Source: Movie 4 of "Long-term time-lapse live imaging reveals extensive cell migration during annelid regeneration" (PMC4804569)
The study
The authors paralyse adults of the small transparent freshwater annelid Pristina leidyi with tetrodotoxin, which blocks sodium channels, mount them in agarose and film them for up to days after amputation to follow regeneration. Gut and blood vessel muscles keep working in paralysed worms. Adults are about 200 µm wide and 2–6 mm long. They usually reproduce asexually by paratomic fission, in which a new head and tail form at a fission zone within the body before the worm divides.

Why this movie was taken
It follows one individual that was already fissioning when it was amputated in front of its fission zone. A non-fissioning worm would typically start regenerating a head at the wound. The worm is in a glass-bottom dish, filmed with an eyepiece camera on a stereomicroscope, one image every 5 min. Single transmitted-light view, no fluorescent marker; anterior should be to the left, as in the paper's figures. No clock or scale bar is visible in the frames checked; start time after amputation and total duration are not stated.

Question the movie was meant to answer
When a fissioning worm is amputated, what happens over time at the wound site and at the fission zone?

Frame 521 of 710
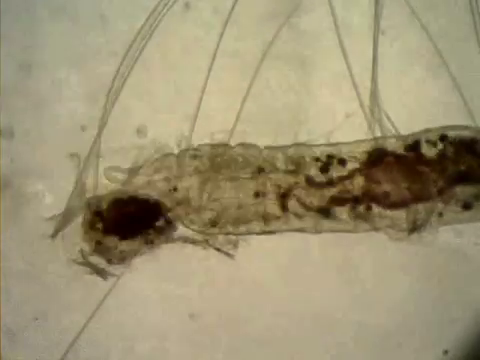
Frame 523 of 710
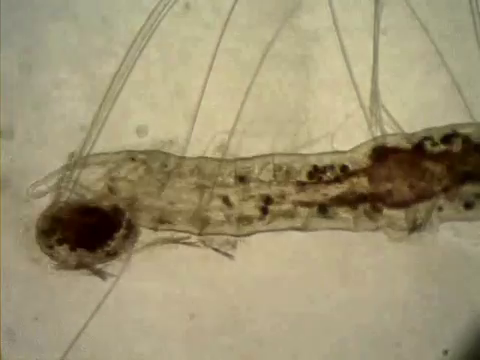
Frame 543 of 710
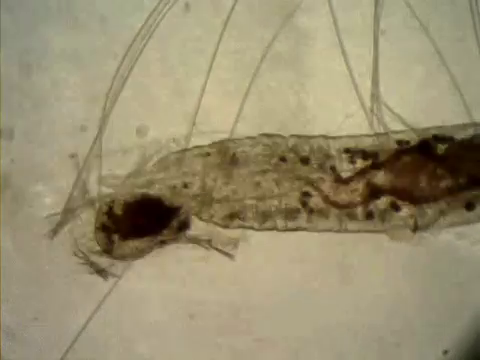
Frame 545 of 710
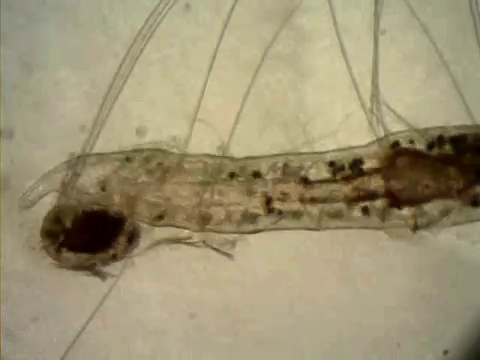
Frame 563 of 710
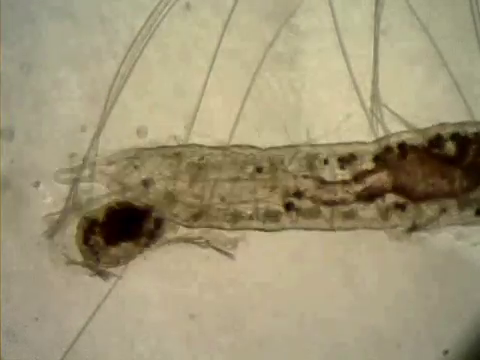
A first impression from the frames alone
The newly built segments contract repeatedly under tetrodotoxin while old tissue just behind them hardly moves. Seen: in frames 521, 543, 563, 581, 619 and 628 the new segments shorten and widen, the slender gut tract buckles, and they later re-extend. The stomach and the old hair chaetae barely shift. Inference: if the toxin had simply worn off, the old segments should also move, so new muscle or nerve may be less dependent on tetrodotoxin-sensitive sodium channels, or excited by calcium. The main alternative is mechanical: old chaetae anchor the old body in agarose, while the new segments are free to slide. Earlier stump contractions (frames 157 and 304) show that old tissue was not always silent, which weakens the strict new-versus-old reading.

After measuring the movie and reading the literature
Newly grown worm head moves; old body stays
In one worm paralysed by a toxin that was then washed away, the newly built front end widened and pulled back in 15 late frames while the small visible part of the older body just behind it changed little; why this happens was not tested.

The test that would settle the cause, fresh toxin or freed chaetae while the new head moves, cannot be run on these films. What follows establishes a movement, not a mechanism.

A worm with a fission zone was paralysed, cut in front of that zone and filmed every 5 min. The first reader saw the new head and front segments contract late while old tissue behind hardly moved, and suggested that new muscle or nerve depends less on TTX-sensitive channels.

In this one worm the movement is real. In frames 506-709, 15 kept frames show the new region more than 8% wider than its running median (median 14%); the old region changes by a median of 1% and exceeds 8% in 0 of 15. Before that only frames 157 and 305 pass. The slender gut buckles and the front re-extends by the next kept frame or two. The old ventral chaeta stays within 2 px horizontally in 10 of 10 late events tracked; five were not tracked.

Several results weaken a strict new-versus-old rule. The same chaeta moved about 12 and 18 px in 2 of 2 early events, the second on a weaker match. Flow inside the old region reached 5-12 px in several late events, partly gut, and old width rose 5-7% in four. The old stump shortened at 157 and 305. Only about 100 px of old body is visible, and isometric contraction would be missed.

Other films agree only in part. New heads move late in 2 of 2 head-regeneration movies, from about 95-109 hours, but old tissue in Movie 1 also moved more, and Movie 3 does not allow the comparison. In the tail-amputation movie the end with its last old segment moved at 12:35 hours, before obvious new tissue.

The first reader's premise needs correcting: worms were incubated in toxin for 4-16 h, washed three times and kept in spring water, with the block called essentially irreversible. The simplest candidate is that cells made after the pulse have unblocked ordinary channels. Yet pale fission-zone tissue was already there at frame 1, so not all of it need be unexposed. Anchoring by chaetae and incomplete paralysis remain open.

The paper describes this movie only as accelerated head development. I found no remark on moving new tissue in the passages and Figs 1-3 examined, nor in seven searches; the Discussion was not read in full, and two related studies were not opened. A second toxin pulse once the head is complete should silence ordinary channels and spare insensitive ones.

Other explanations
1. Mechanical: chaetae hold the old body in agarose, the new part slides free; old muscle may contract isometrically. For: dorsal bundle stays within 2 px horizontally. Against: the old ventral chaeta moved at 157 and 305, and old width barely changes late. Not testable here; about 0.2. 2. General incomplete paralysis or wearing-off, with drive from the maturing head. For: stump and Movie 2 movements, old region in Movie 1 also moving more late. Against: authors never saw normal mobility return; old region in view changes little. About 0.2. 3. TTX-insensitive sodium or calcium excitability in new tissue (first reader). The authors mention insensitive sodium channels to explain normal regeneration. Not needed because toxin was washed out, but not excluded. About 0.12. 4. Imaging artefact: agarose-held chaetae stay fixed while the head moves tens of px; under 0.03.

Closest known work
Nearest opened: PMC4804569, same worms, block kept after washout, movies that contain the behaviour; what is left is the measured late contractions of the new region beside a nearly still old region in one worm. PMC5051023 (opened by keyword): P. leidyi fission makes a new head and worms then physically detach; no TTX passage returned. PMC10220813 (opened by keyword): mouse muscle strength recovers within 24 h as blood TTX falls; general recovery of old tissue, not new tissue. PMC2920548 (abstract listing only): TTX binds sodium channel site 1. Seven searches found no report of motile new tissue on a TTX-paralysed annelid. Refs 37 and 38 of the source paper (regeneration-fission interaction; cell migration in fission) were not opened.

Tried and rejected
Whole-frame difference as event detector: flicker gives false peaks. Dense flow in the old region mixes gut with body wall and fails for large jumps; its contrary values are reported. Widths at x=230 and x=400 discarded because stump, chaetae or debris disturb the edge. Movie 3 flow unreliable: a 'quiet' frame gave about 40 px; judged by eye.

